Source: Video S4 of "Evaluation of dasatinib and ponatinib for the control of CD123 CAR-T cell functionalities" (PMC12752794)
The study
The authors work with human CAR-T cells engineered to recognise CD123, a protein found on some leukaemia cells and, at a lower level, on endothelial cells. They test in culture how two tyrosine kinase inhibitors, dasatinib and ponatinib, act on these T cells.

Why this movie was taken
It is part of a real-time cytotoxicity assay. HMEC-1, an adherent human endothelial cell line, was stained red (CellTracker Deep Red) and cultured with CD123 CAR-T cells at a 1:1 ratio with 50 nM dasatinib, in medium conditioned by CAR-T cells and CAL-1 leukaemia cells. The T cells were not given the red dye. Cytotox Green in the medium stains dead cells; a cell both red and green counts as a dead target cell. Single Incucyte S3 field, 10x, 1.75 x 1.29 mm, scale bar 400 µm, one image every 2 h; the printed clock runs from 0 to 50 h.

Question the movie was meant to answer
What happens to the endothelial cells, in shape, number and survival, over two days with CAR-T cells and 50 nM dasatinib?

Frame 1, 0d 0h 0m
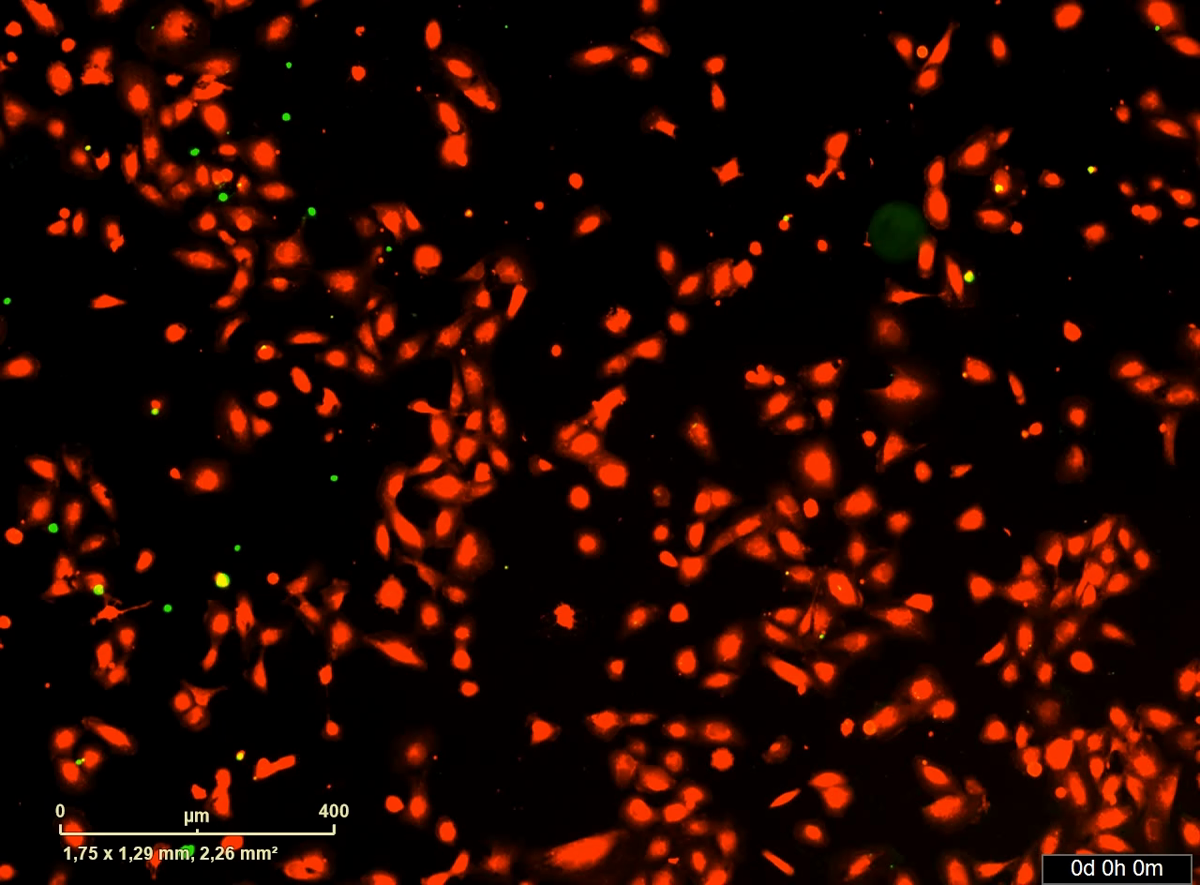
HMEC-1 endothelial cells are the potential victims here. In vessels such cells spread on matrix, join into a sheet and form the barrier between blood and tissue. They carry a little CD123, the IL-3 receptor alpha chain, so a CAR-T cell aimed at leukaemia may also engage them. CAR binding normally signals through the Src-family kinase Lck to release perforin, granzymes and cytokines. Dasatinib blocks Lck, and so should restrain killing, but it also inhibits Src and Abl kinases that endothelial cells use for adhesion and spreading. The conditioned medium probably adds inflammatory cytokines, so shape change or death could come from T-cell contact, soluble factors or the drug itself.

At time zero the endothelium is mostly alive and attached but subconfluent: several hundred CellTracker-loaded cells lie in loose clusters with wide bare gaps. Many are polygonal or spindle-shaped, some with thin processes, while others are compact and round, perhaps still spreading after plating. Only a few cells carry both CellTracker and Cytotox, so target death is low at the start. The small objects with Cytotox alone are probably dead T cells or debris; living T cells carry no dye and cannot be seen, so their contacts must be inferred.

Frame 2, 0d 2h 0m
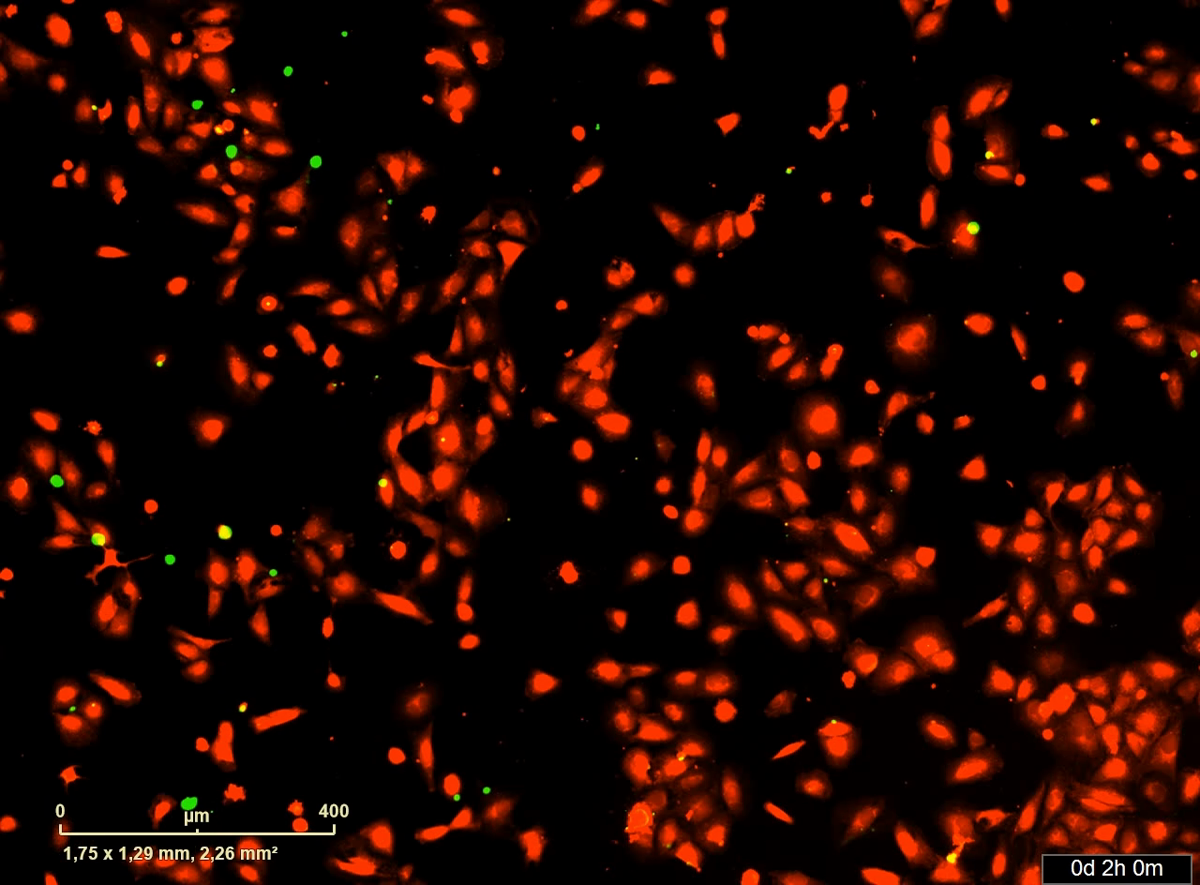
Most endothelial cells stay attached and alive, and many settle further onto the substrate, but a few isolated ones already fail. Spreading needs integrin adhesions and actin-driven lamellae, partly through Src-family kinases, so 50 nM dasatinib has not visibly stopped it here. In the denser clusters, several cells are flatter, with thin, faintly loaded margins around a brighter body, and neighbours abut more closely. Elsewhere two large compact cells lose about two-thirds of their area within these 2 h (from about 1,100–1,300 to 370–490 µm²), one ringed by small fragments. Neither takes up Cytotox through its body, so this looks like contraction or failed attachment rather than lysis; it is early for a CAR-T attack, though contact with unseen T cells cannot be excluded. The shared displacement of the whole field is stage shift, not migration.

Target death stays rare: the brightest CellTracker- and Cytotox-positive objects were already there at time zero, and only a few small Cytotox spots newly lie on or beside endothelial cells. Some Cytotox-only bodies have enlarged. Those could be dead T cells, debris or dead targets that have lost their dye, so two fairly quiet hours do not yet show that dasatinib is protecting the endothelium.

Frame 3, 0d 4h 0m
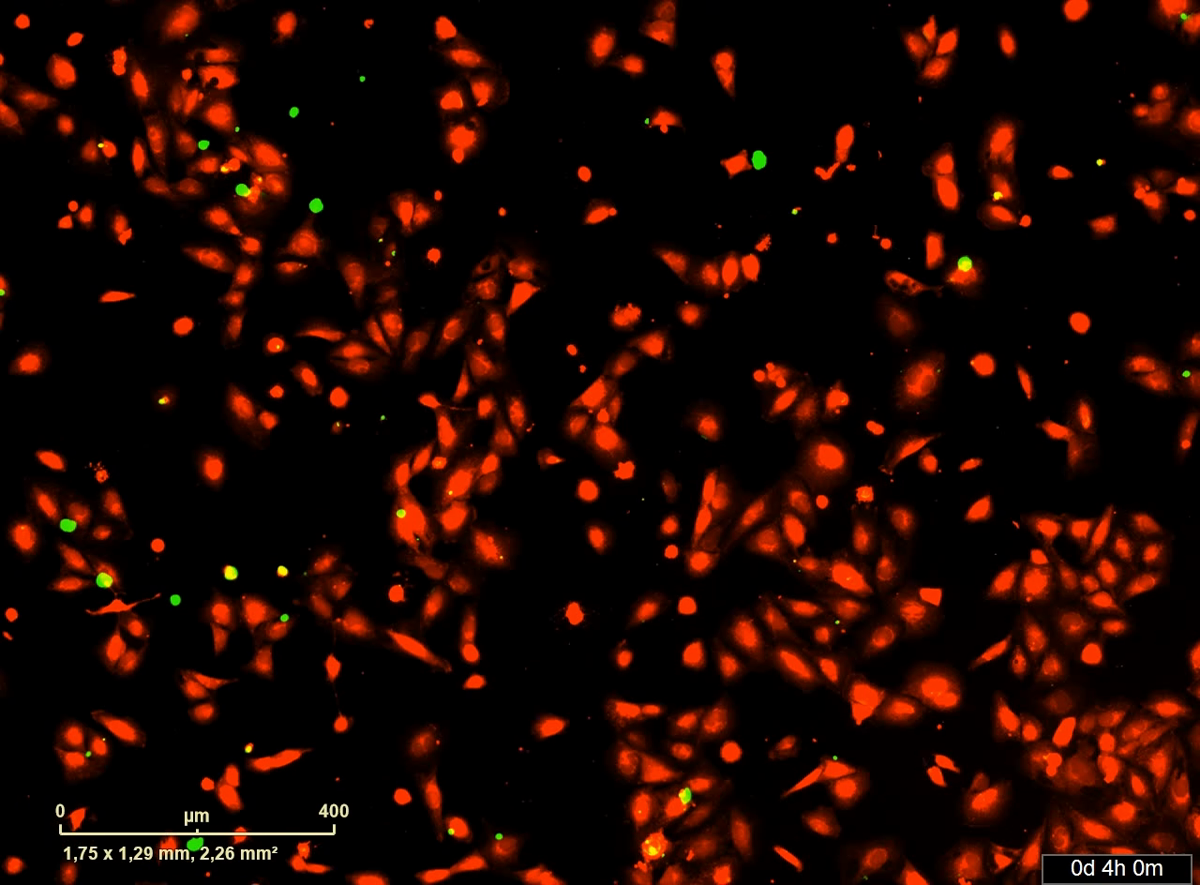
Spreading still outpaces killing. The endothelial cells remain motile: in the dense clusters they flatten with broader, fainter margins and abut along thin seams, and in the gaps some stretch into spindles. Actin and adhesion machinery therefore still works with 50 nM dasatinib present. One cell has been replaced by two smaller wedge-shaped cells lying side by side, most likely daughters of a division between images, so some cells may also be cycling.

The first convincing target deaths appear, but they are few. A compact, isolated endothelial cell that excluded Cytotox at 2 h now carries it along with CellTracker, and in the lower cluster Cytotox has grown stronger on one or two cells. Another compact cell has broken into small fragments without Cytotox, which suggests early apoptosis. Poor attachment could explain the isolated deaths as well as CAR-T attack. A new Cytotox-only body beside a living cell is probably dead T cells.

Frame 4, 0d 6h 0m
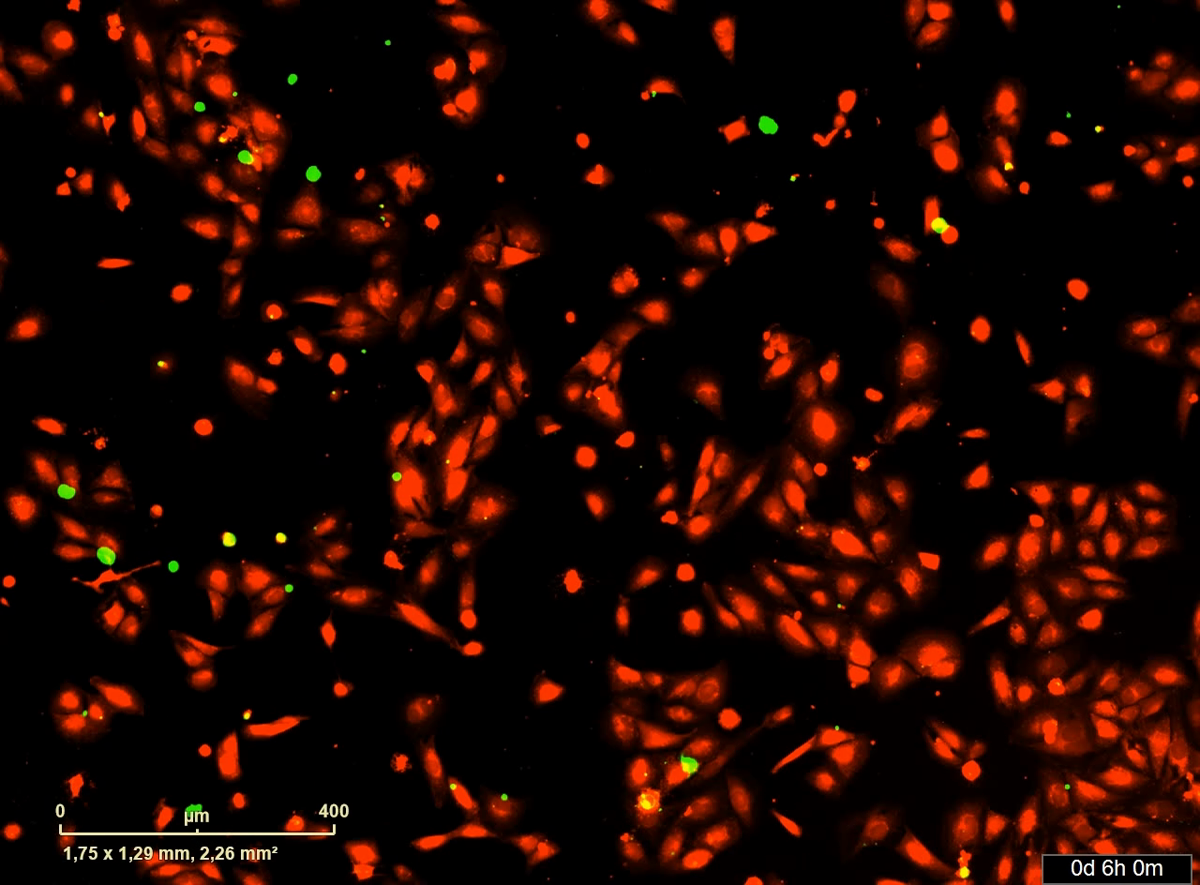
The endothelium is dividing in behaviour: cells within clusters keep spreading, while scattered compact cells go on failing. The two presumed daughters from 4 h have flattened and lengthened side by side, which supports division, and one cell in the lower cluster appears to have drawn out a long trailing process. Adhesion and actin-driven shape change therefore persist with dasatinib.

Elsewhere, isolated CellTracker-loaded cells shrink or roughen. One angular compact cell, already ragged at 4 h, is now a small knobbly body with a thin fibre, and another smooth round cell now has a ragged edge. Both largely exclude Cytotox, so their membranes are mostly intact; this looks like apoptotic blebbing or loss of adhesion before lysis. A few spread cells have also rounded up, including one beside a Cytotox-positive body, but rounding could equally precede mitosis.

Cytotox-positive targets have hardly increased. Perforin-driven lysis usually admits such dyes quickly, so these slow, scattered changes do not suggest vigorous CAR-T killing yet.

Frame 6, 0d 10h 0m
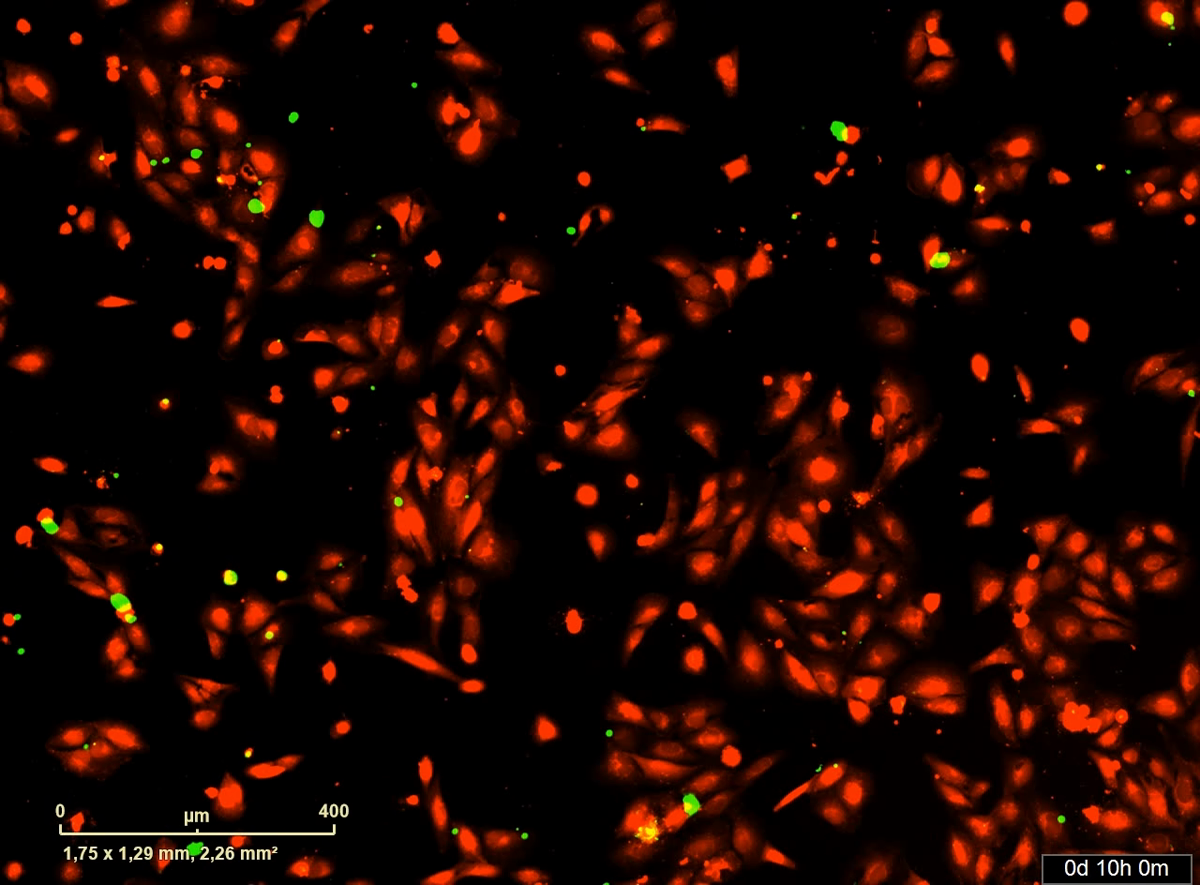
The endothelial cells stay attached and mostly viable, but retraction now reaches the clusters, so the split I drew at 6 h between spreading clustered cells and failing scattered cells is too simple. In the central cluster, one spread cell narrows by 8 h and by 10 h is a small lobed body; in the lower dense cluster, several cells draw up into a bright, rounded clump. Neither shows clear Cytotox entry, so this is contraction and detachment, possibly early apoptosis, rather than lysis.

Two candidate deaths appear on the left. The cell with the long branching process, pressed against a growing Cytotox body at 8 h, has by 10 h pulled in to a small round body overlapping Cytotox on two sides, a possible T-cell attack. Nearby, an isolated compact cell that had shrunk over several hours without Cytotox admits it by 8 h, a delay that fits apoptosis before rupture.

A Cytotox-only body moves from open substrate to touch an endothelial cell. It is probably a loosely attached T-cell aggregate containing dead cells, and overlap at such contacts does not prove target death.

Elsewhere spreading continues, and a cell rounded at 6 h has been replaced by flatter forms, suggesting respreading or division. Killing remains slow and patchy, consistent with dasatinib restraint but not proof without the untreated film.

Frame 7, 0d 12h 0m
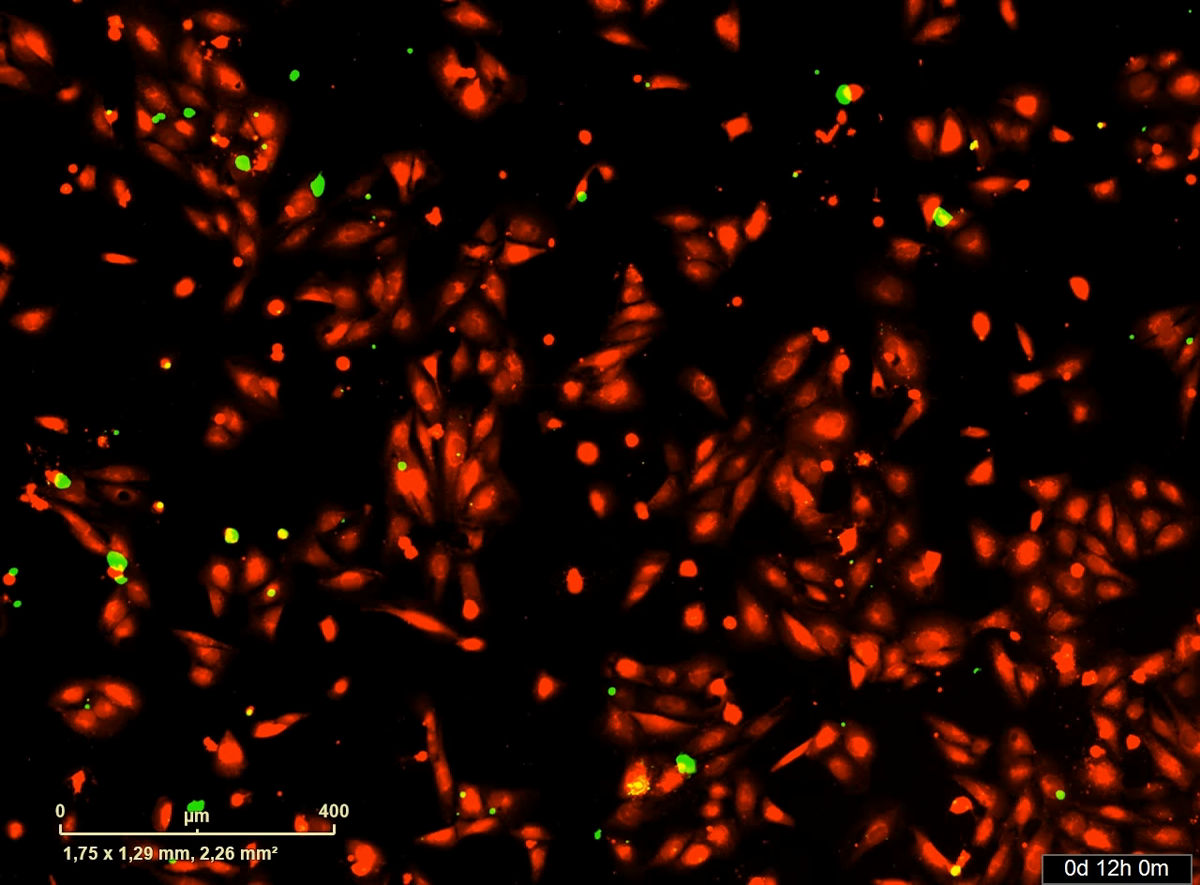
Endothelial contraction now outpaces spreading in places, yet it still runs ahead of membrane rupture. Beside the gap in the right-hand central cluster, a long spread cell has shortened into a jagged, compact body with small fragments nearby, and a neighbour has withdrawn its long tapering process. A rough body close by has become more finely fragmented. None clearly takes up Cytotox, a pattern that fits actomyosin contraction and apoptotic blebbing better than rapid perforin lysis.

The bright rounded clump I noted in the lower cluster is now smaller and ringed by particles; some cells have probably fragmented, though others may have moved off or respread. Near the left edge, compact cells beside a Cytotox-positive body have also turned ragged, so local T-cell attack remains possible.

Flattened cells elsewhere hold their contacts, and one compact cell appears replaced by flatter, abutting forms, suggesting respreading or division. Attachment is being lost cell by cell, while Cytotox-positive targets barely increase.

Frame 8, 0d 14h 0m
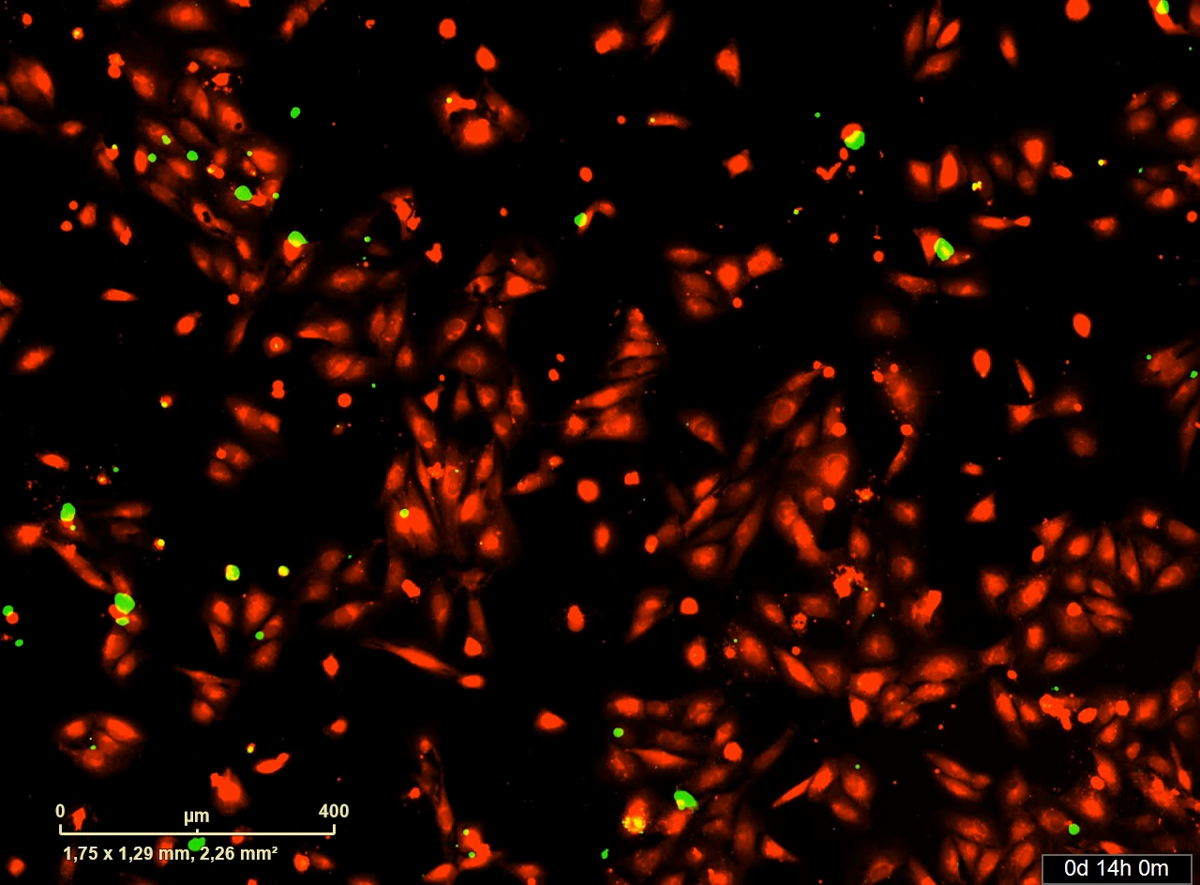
Endothelial cells keep failing one at a time, and contraction is moving on to fragmentation. The jagged cell beside the central gap, compact at 12 h, is now a bubbled mass; a neighbouring elongated cell has apparently become a small, pocked round body. In the lower-right cluster, a lobed cell has drawn up into a larger irregular clump, perhaps with a neighbour, and a fan-shaped pair in the upper-left cluster has collapsed into jagged pieces.

These bodies remain largely Cytotox-negative, so the 2 h interval supports apoptotic blebbing, with membranes still closed, over immediate lysis. Small Cytotox spots touch some of them, but could be dead T cells, so granzyme-triggered apoptosis, cytokines and drug-weakened adhesion all remain possible.

Contraction may not always commit a cell: the ragged cells near the left edge that I linked to local attack now look smoother and flatter. Most clusters hold their contacts, and an angular cell near the right edge extends a process to its neighbour.

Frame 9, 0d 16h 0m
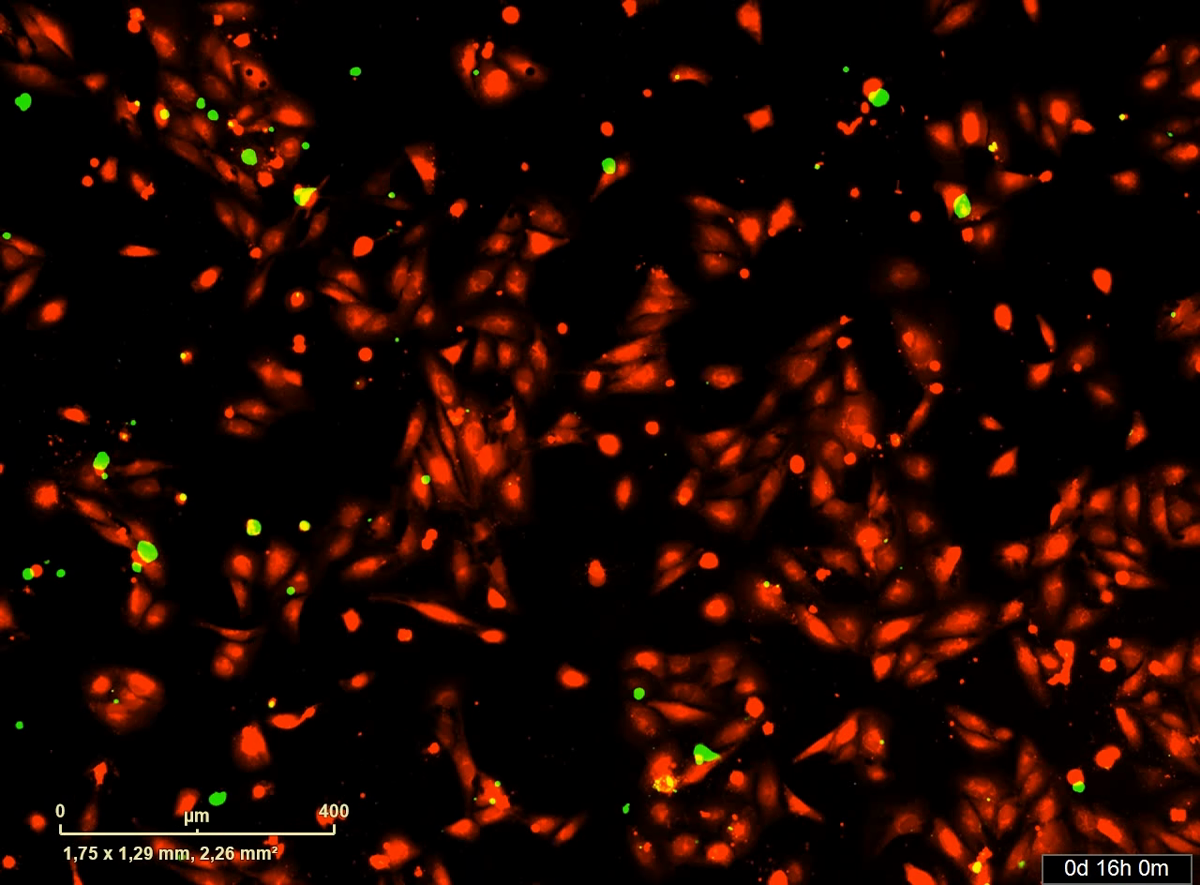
The endothelial cells still change shape far faster than they lose membrane integrity, and some collapses now look incomplete. The bubbled cell beside the central gap has become a smoother, rounded body with a short tail, while the fan-shaped pair in the upper-left cluster, which I called collapsed into pieces at 14 h, has been replaced by a smooth triangular cell that seems attached. Blebbing there was probably reversible contraction, so it is a weaker sign of apoptosis than I implied.

Other cells do not recover. The pocked round body has shrunk to a knobbly remnant, and the lower-right clump has tightened into a curved, fused-looking mass. Near the right edge, the angular cell has lost the process it had extended to its neighbour, so contacts remain unstable. A newly rounded, smooth cell in the central cluster could be entering mitosis or detaching.

Cytotox remains scarce on these bodies. A Cytotox-positive particle now abuts a rounded cell, but contact alone does not show a kill.

